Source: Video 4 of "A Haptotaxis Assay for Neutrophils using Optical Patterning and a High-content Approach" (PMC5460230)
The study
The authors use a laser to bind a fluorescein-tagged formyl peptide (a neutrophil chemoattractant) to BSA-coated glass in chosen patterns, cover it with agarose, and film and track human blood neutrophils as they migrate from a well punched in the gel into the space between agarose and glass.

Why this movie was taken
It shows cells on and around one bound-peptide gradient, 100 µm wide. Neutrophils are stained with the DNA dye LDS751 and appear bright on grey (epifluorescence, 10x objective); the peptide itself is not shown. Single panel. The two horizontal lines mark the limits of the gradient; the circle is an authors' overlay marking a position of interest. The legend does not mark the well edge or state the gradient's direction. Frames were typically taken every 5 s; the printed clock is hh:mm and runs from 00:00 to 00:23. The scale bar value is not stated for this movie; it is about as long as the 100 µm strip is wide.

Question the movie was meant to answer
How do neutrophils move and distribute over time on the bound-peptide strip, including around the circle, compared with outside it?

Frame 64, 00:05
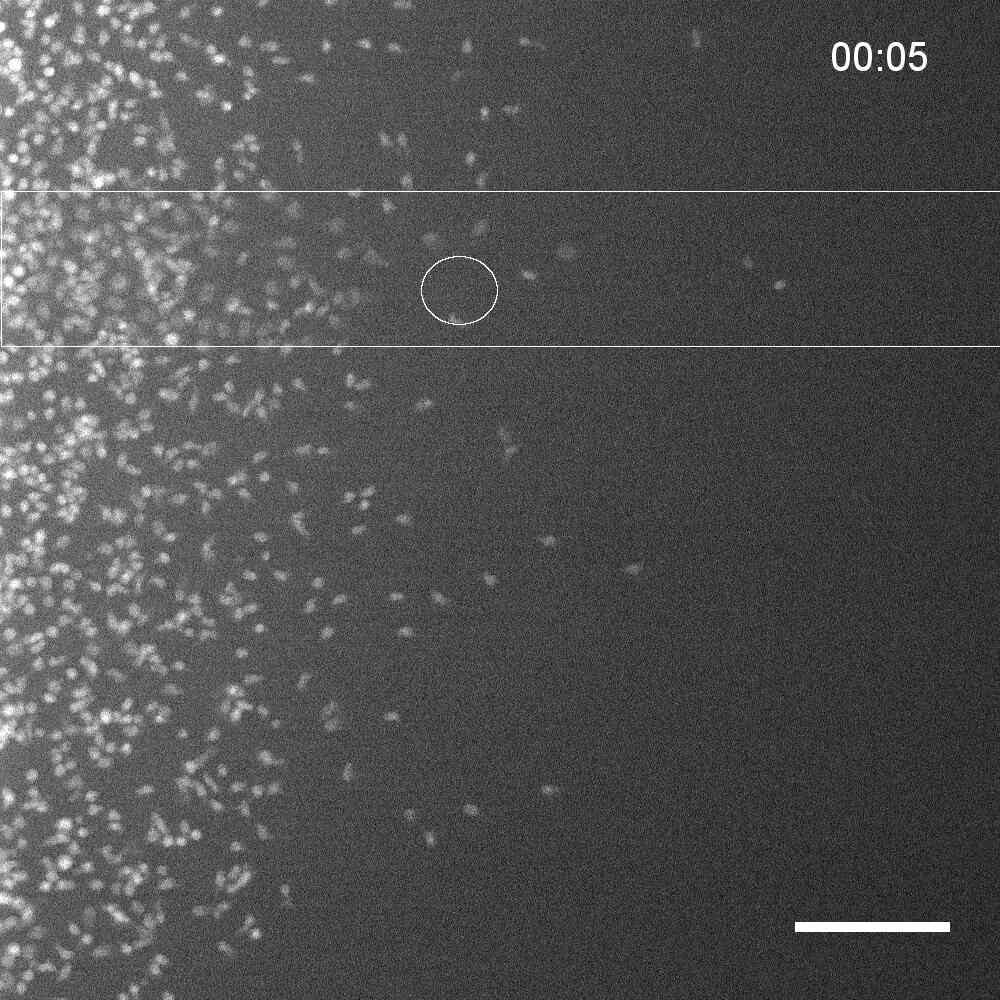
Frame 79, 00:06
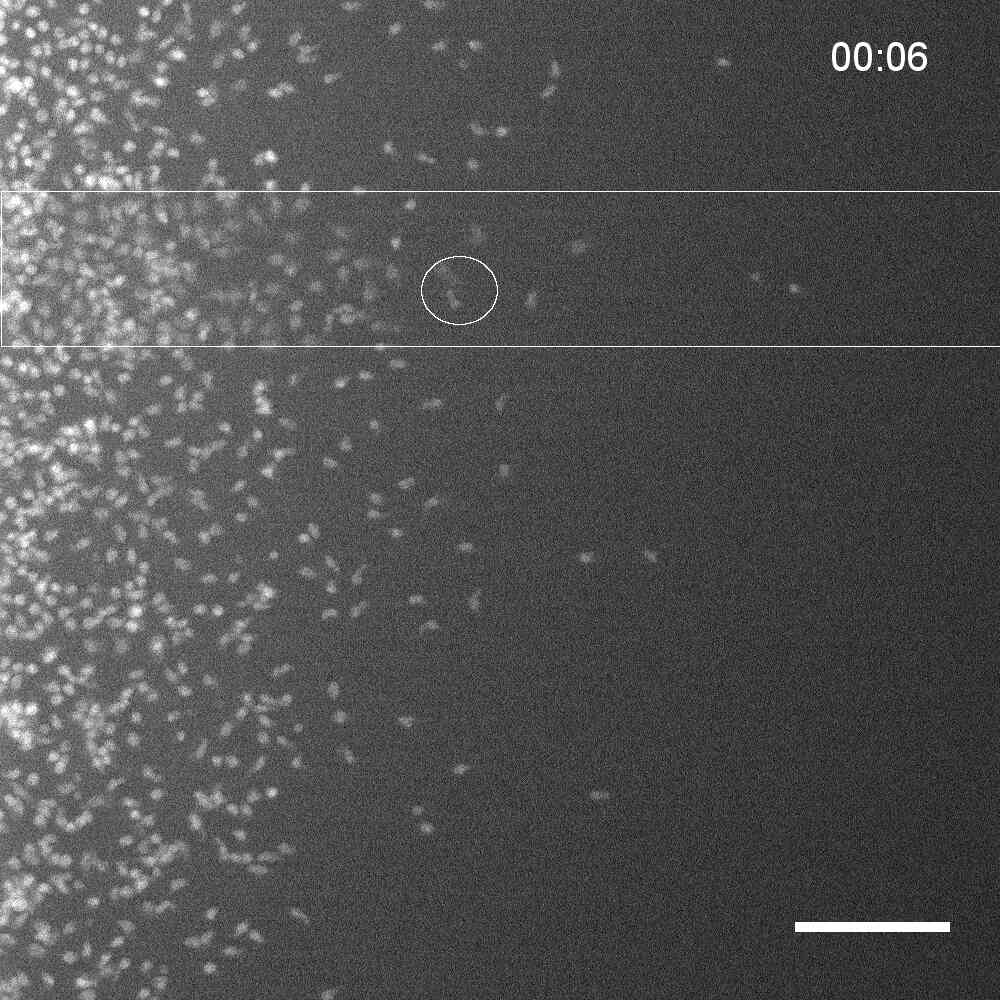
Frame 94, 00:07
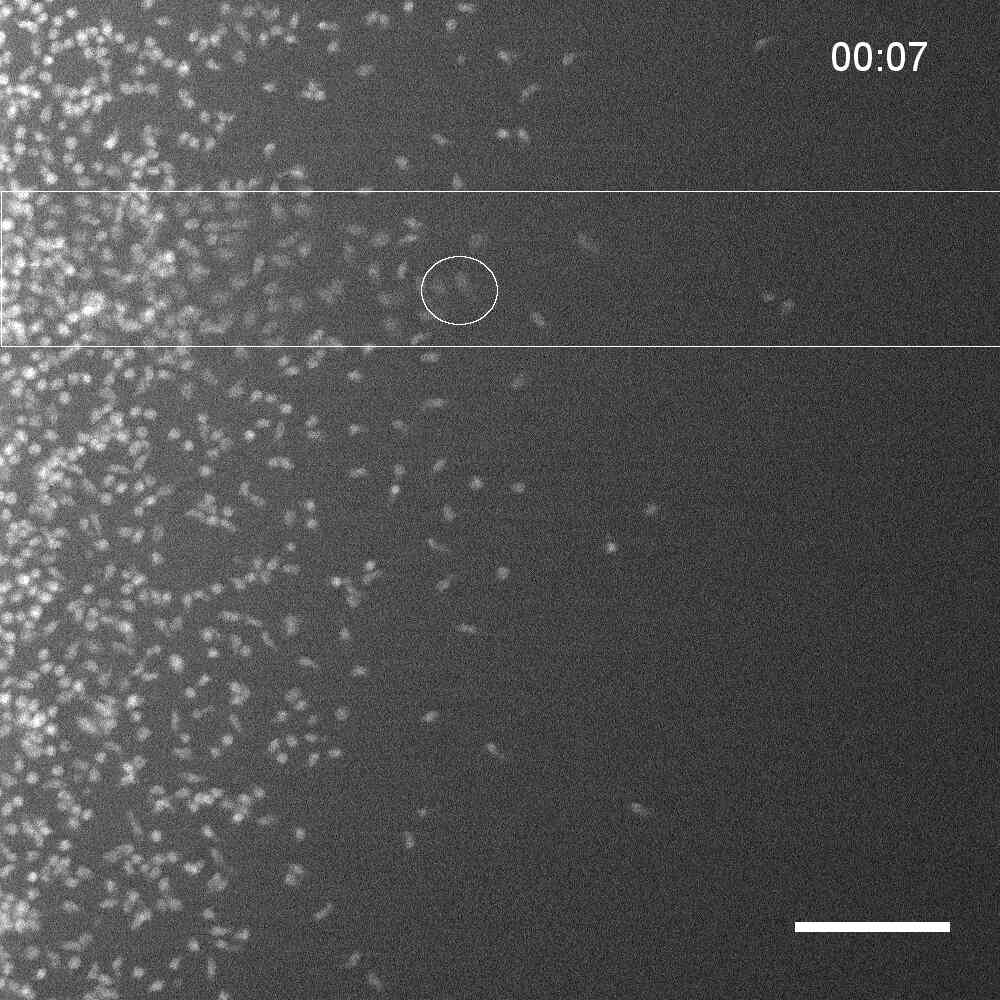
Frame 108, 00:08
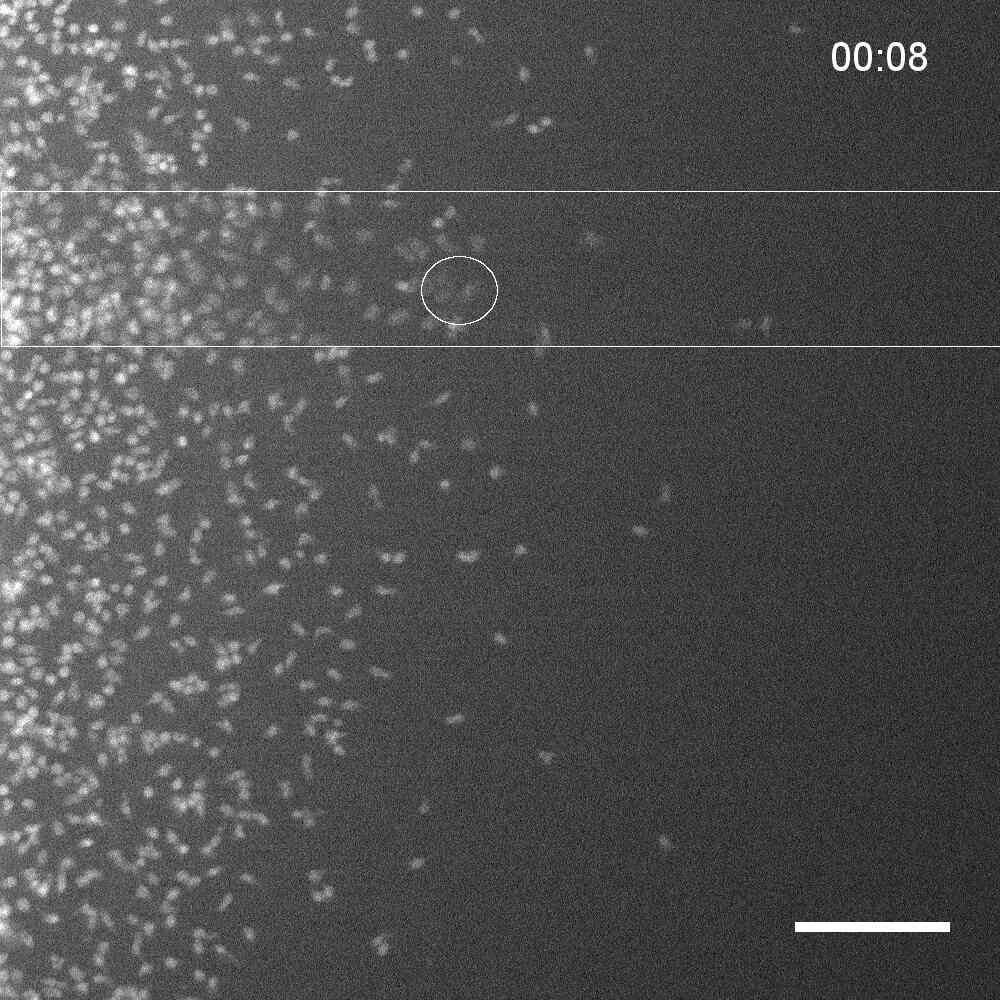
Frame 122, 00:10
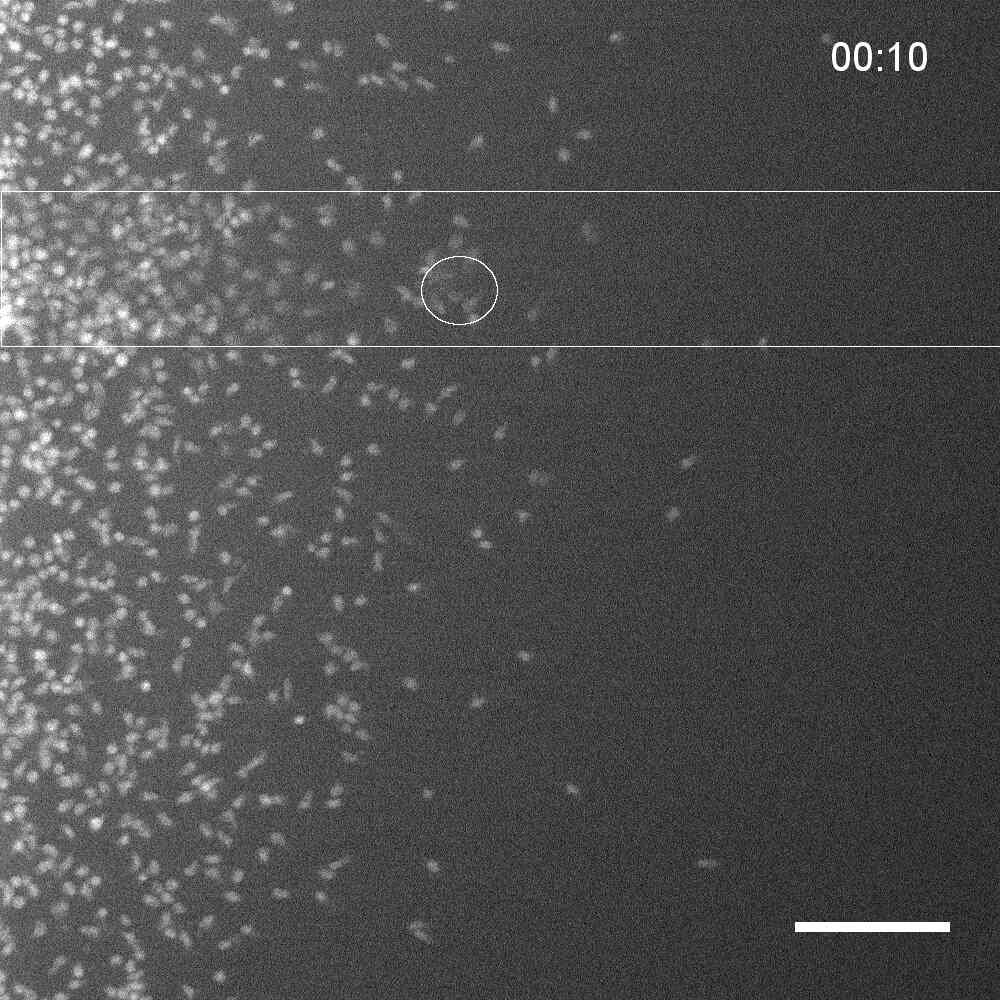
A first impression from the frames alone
Neutrophil gathering stays pinned to one place while other knots dissolve. Seen: the circle is empty at 00:00, gains its first cells at 00:05-00:06, and holds a group across a sparse gap from the main strip front by 00:10. The group stays centred there to the end. Knots and files outside the strip loosen or move within a few minutes. Known: neutrophil swarms often start around a dying cell or other focal trigger and can be amplified by LTB4. Inference: a random first encounter should give a cluster that wanders, so a fixed one suggests something local on the glass, such as a peptide-rich spot, unstained debris or a damaged cell, or else strong adhesion of the founders. No trigger is visible, but LDS751 would not show bound peptide or unstained debris. Caveat: the authors placed the circle, perhaps because cells gathered there, so choosing the site afterwards inflates its apparent specialness.

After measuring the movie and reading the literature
Neutrophil cluster holds its place on peptide strip
On a strip of glass-bound formyl peptide, one group of human neutrophils gathers where two moving cells met and stays near that spot to the end of the movie, which the authors made to show this cluster; slow-moving cells alone can sometimes give such a lasting crowd, and what starts it is untested.

This rests on one cluster in one movie, and the cause could not be tested: the strip's peptide is not shown, no dead-cell dye or LTB4 block was used, and 0 of 4 other movies gives a like-for-like replicate.

What is seen is solid. The circled place holds one or two rim cells until about frame 50. Two moving neutrophils, one from below and one from above the strip, meet there near frames 75-83. By frames 100-140 a dense group stands ahead of the strip front, across a gap half as dense. Its centre then stays within about 17 µm per axis, drifting outward about 15 µm. From frame 115 a 20 µm disc there never averages below 5.3 cells; the best other strip site keeps 2.9 and the best of 640 outside discs 2.2.

Is that special? Less than it looks. Walkers that ignore each other, slow and confined to the strip, reach such a score in 24 of 300 and 6 of 300 runs, and more often if seeded from the full profile (65 and 28 of 200). Cells at the circle are indeed slow, median 4.1 µm/min against 15-18 outside. A second strip site also persists later. So a fixed place does not by itself demand a trigger, as the first reader supposed.

Assembly does suggest attraction. At frames 60-150, 12 of 15 tracks starting to either side ended closer to the centre, against 36 of 76 at other strip centres and 21 of 75 off the strip; after frame 180 it is 9 of 20. Several results speak against a clean swarm. Inflow begins before the founders meet, its scan maximum lies further along the strip, track-based rates are modest, and cells ahead do not clearly return (1 of 2, then 3 of 7). Attraction to the group and entry onto the peptide remain unseparated. I put swarm-like gathering at about 50%, slowing with chance crowding at 30% and a fixed trigger at 15%. No stained object precedes arrival and both founders keep moving, but peptide and unstained debris are invisible; typical patterns do carry bright specks.

The paper made this movie to show clustering, labels the circle 'the center of a cluster' and describes cells moving randomly around a central position. It plots neither inflow nor a comparison of sites in the panels viewed. Swarms that start from a target or pioneer, grow and stabilise are known. What remains is a small quantitative addition.

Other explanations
(a) Slowing on peptide plus chance crowding, no attraction: about 30%. For: simulations reach the circle's persistence in 2-8% of runs (circle left out of the profile) and 14-33% (left in); a second persistent strip site appears; Poisson excess is modest. Against: 12 of 15 tracks inward. The simulation has no drift, no volume exclusion and assumed speeds.
(b) Fixed local trigger on the glass (peptide-rich spot, debris, lysed cell): about 15%. For: fixed place; cells round a less bright centre at f112-127; typical patterns in Fig. 2a and Fig. S1a,b show bright specks. Against: no stained object before arrival (DoG maximum 0.42 and 0.01, empty-reference maximum 0.86-0.98); founders, 2 of 2, kept moving. Bound peptide and unstained debris are invisible, so not excluded.
(c) Drift, splice or overlay artefact: under 5%. Site choice does inflate the apparent rarity.
(d) The reader's premise that an unseeded cluster must wander is weakened: non-interacting slow walkers can give a lasting fixed crowd.

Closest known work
Nearest: PMC5460230 (opened, source) names and circles this cluster; left over are the site comparison, the inflow count and the slow-walker test.
PMC7804120 (opened, passages): primary human neutrophils and HL-60 cells swarm in vitro with scouting, growth after first contact and stabilisation; there a zymosan target is printed, here none is seen.
PMC8298094 (opened, passages): zebrafish swarms around a pioneer that stops, rounds up and releases chromatin; transient clusters too. Here 2 of 2 founders kept moving.
PMC7372224 (opened, passages): clustering neutrophils amplify signalling on contact with necrotic tissue or each other, in wounds.
PMC8764451 (opened, passages): fMLP plus bacteria raise LTB4 in human neutrophils; loose clusters proposed to feed swarming.
PMC11201259, PMC10777075, PMC7184738: abstracts only.

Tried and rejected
Stained object before arrival: none. Arrested or bursting founder: 0 of 2. Attraction from all sides: not shown. Circle as unique inflow peak: rejected by the scan. Following other knots by mean shift: unreliable, replaced by fixed discs. Turnover: only 6 entries and 3 exits linked. Slow-walker simulation, missing from my first version, was run and weakened the claim that persistence needs a special cause. First detection script gave no output and was rewritten.

